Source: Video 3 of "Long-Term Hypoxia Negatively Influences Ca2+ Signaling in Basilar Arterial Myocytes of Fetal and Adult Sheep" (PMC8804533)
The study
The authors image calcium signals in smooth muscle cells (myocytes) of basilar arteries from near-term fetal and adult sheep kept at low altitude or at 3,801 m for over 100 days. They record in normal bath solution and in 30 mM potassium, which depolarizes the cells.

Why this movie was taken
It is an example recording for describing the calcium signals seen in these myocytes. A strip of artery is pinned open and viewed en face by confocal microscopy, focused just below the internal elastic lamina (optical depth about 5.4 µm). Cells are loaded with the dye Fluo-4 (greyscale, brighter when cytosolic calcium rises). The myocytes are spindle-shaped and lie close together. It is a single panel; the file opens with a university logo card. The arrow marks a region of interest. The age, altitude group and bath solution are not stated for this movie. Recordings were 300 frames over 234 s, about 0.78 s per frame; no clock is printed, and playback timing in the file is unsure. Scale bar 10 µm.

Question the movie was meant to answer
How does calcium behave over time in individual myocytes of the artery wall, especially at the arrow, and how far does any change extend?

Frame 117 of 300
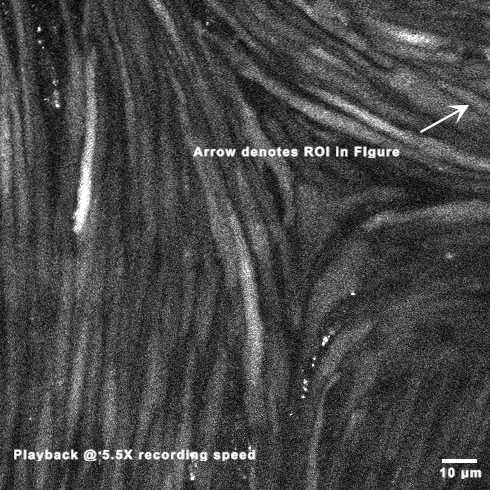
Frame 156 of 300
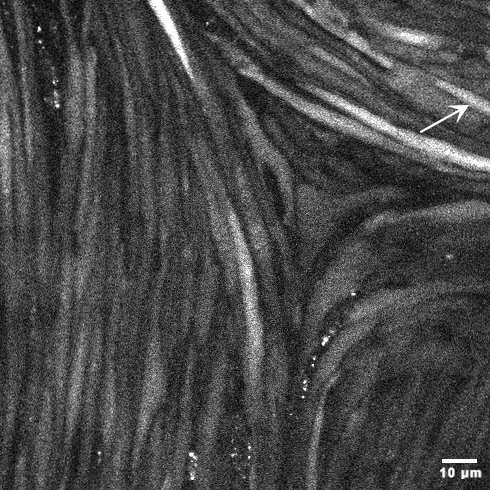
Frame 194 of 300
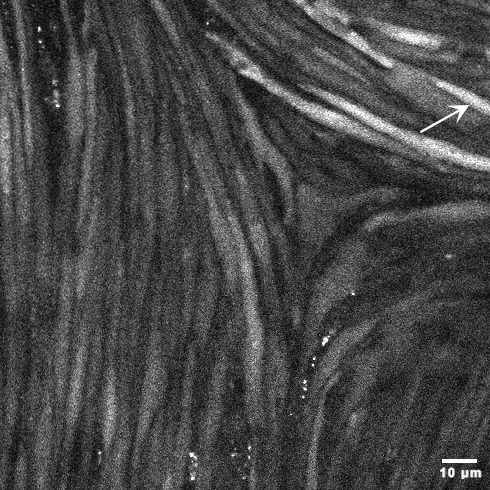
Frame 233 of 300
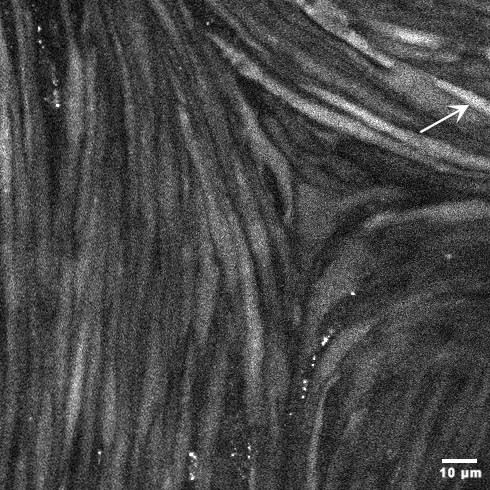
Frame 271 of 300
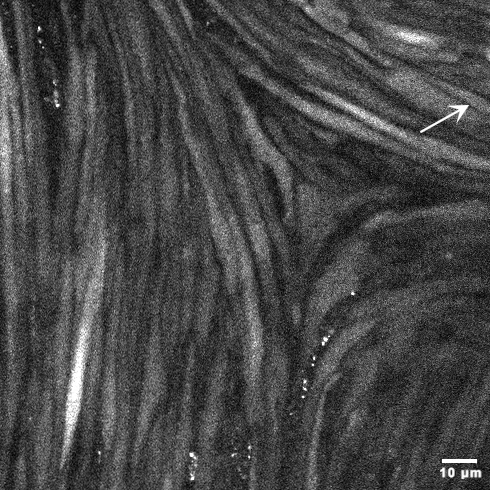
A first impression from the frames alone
Calcium turns on as a wave but does not turn off as one. Seen: in the upper cell the onset travels from the lower tip (about 113-121), but calcium falls almost together along the cell by 146. In the low cell the onset travels upward (246-271), and the last-recruited upper stretch fades first while the start region stays high to 291. A pulse of fixed duration should end first where it began. Inference: a cell-wide stop signal, such as membrane repolarization or global pumping, may end the event, or a persistent source near the start site may feed a decaying spread. That turn-on and turn-off differ is clearer than why.

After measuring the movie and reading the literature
Calcium spreads as a wave, falls nearly together
In 2 of 2 artery muscle cells measured closely, calcium rose in a slow wave along the cell, but the half-way point of its fall did not follow that wave: it came at about the same time everywhere in one cell and slightly earlier at the far end in the other.

No test of mechanism could be run: there is no voltage, store-calcium or drug data, and each cell gives one event. What follows is about timing.

The first reader said that in two myocytes calcium turns on as a wave but does not turn off as one. At the half-way level this holds in 2 of 2 cells, but in different ways. After removing repeated frames and checking drift, I traced each cell's midline using low pixel percentiles, because the bright end is clipped in the display.

In the upper cell the half-rise creeps over about 50 um in about 6 s, roughly 8 um/s. The half-fall has no significant slope and the normalised falling traces overlie. Local duration shrinks from about 15 s to 8 s. In the low cell, within the plainly single stretch, the rise travels at about 11 um/s and the half-fall runs weakly the other way. Synthetic traces with the same noise and clipping show that a following fall would have been detected.

Several measurements go against a clean reading. In the low cell the first part of the decline, to 75% of peak, does follow the onset, by about as much as the rise; only the later decline reverses. In the upper cell's less clipped half, one variant gives a small following fall, about 15% of the rise lag. Some noisy edge pixels also follow. Of 14 automatically found travelling events, 11 agree and 3 do not, in a sample whose selection favours agreement and which includes merged cells. Eleven of these come from Video 1, 8 agreeing; Video 2 had none.

The half-fall excludes a fixed-length pulse, and simple spread from a source, which would leave the far end falling at least 3 s later. What remains is a shared ending, such as store run-down, an IP3 fall or repolarisation, or local endings whose length varies along the cell. The upper cell favours the first; the low cell fits the second at least as well. Repolarisation has no direct evidence; high-K work in other arteries attributes waves to IP3-receptor release.

The source paper measures each region alone and, in the text passages and Figs 1, 2 and 5, does not compare on and off along a cell. The nearest paper opened, PMC12126608, reports high-K waves in intact artery without this comparison in the passages read. A hepatocyte parallel recalled from memory was not tested. The timing is firm in two cells; cause and generality are open.

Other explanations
(1) Local endings that differ with position: the start region releases more or clears more slowly, the far end is weaker and shorter. Upper-cell amplitude drops from ~180 to 20 grey levels. Fits the low cell, including its following 75% level and reversed tail; needs a near-exact cancellation in the upper cell. About 0.35.

(2) Clipping or dye saturation prolonging the bright end. The result holds with low percentiles, in the less clipped half and in synthetic controls; Fluo-4 saturation at the start is not excluded. About 0.1.

(3) Passive spread from a source near the start. In the model (56 um, 15 s source; D 15-220 um2/s; removal 0.05-0.3/s) the far end falls 3.2 s or more later in every setting; observed half-fall lag is <=0 at cell length. Simple form rejected; spread mixed with release is not. About 0.05.

(4) Fixed-duration release pulse: predicts equal rise and fall lags. Rejected at half-fall in both cells; the low cell's 75% level taken alone would allow it. About 0.05.

(5) Overlapping separate cell: plausible above y~290 in the low cell; the effect remains without that stretch. About 0.05.

(6) Movement or drift: not seen globally; local movement of a single cell not measured.

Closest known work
Nearest: PMC12126608 (opened). Intact resistance arteries in high K+: a slow uniform calcium rise plus propagating IP3-receptor waves; release is said to end by local store depletion or receptor deactivation. Same: waves in depolarised intact artery. Left as new: comparing rise and fall times along the cell, and the half-fall not following the wave in 2 of 2 cells.

PMC3567057 (opened): store-depletion waves in cultured vascular muscle with a continuous store lumen; makes a shared-store ending plausible, does not time the cytosolic fall.
PMC11573761 (opened): same group, fetal middle cerebral artery; uniform spread, per-ROI kinetics.
PMC3967686 (opened): pseudo-linescans of high-K+ waves in urethral pacemaker cells; no on/off comparison in passages read.
PMC13762476 (opened): spark-to-wave in arterial muscle; detailed kinetics beyond its time resolution.
PMC10253939 (opened): same group's workflow; per-ROI kinetics.
PMC6180170 (opened): liver lobule; nothing relevant found.

Lead from memory, not tested: older hepatocyte work describing a travelling rise with a more uniform decline. If right, this would be a new case of a known kind.

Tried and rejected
Cell-edge pixels to avoid clipping: noisy and mixed with neighbours; some values go against the claim and are reported. Absolute-threshold fall times: the far part falls first, but this is biased by amplitude, so not counted. Automatic event search: 14 travelling events, 11 for and 3 against; several merged cells, text-overlay hits removed, selection on rise lag favours the claim, so weak support only. An unbiased split-sample selection was not run. Simple diffusion and fixed-duration wave: do not fit the half-fall. Literature searches: no direct report, but limited to open papers and title/abstract words.

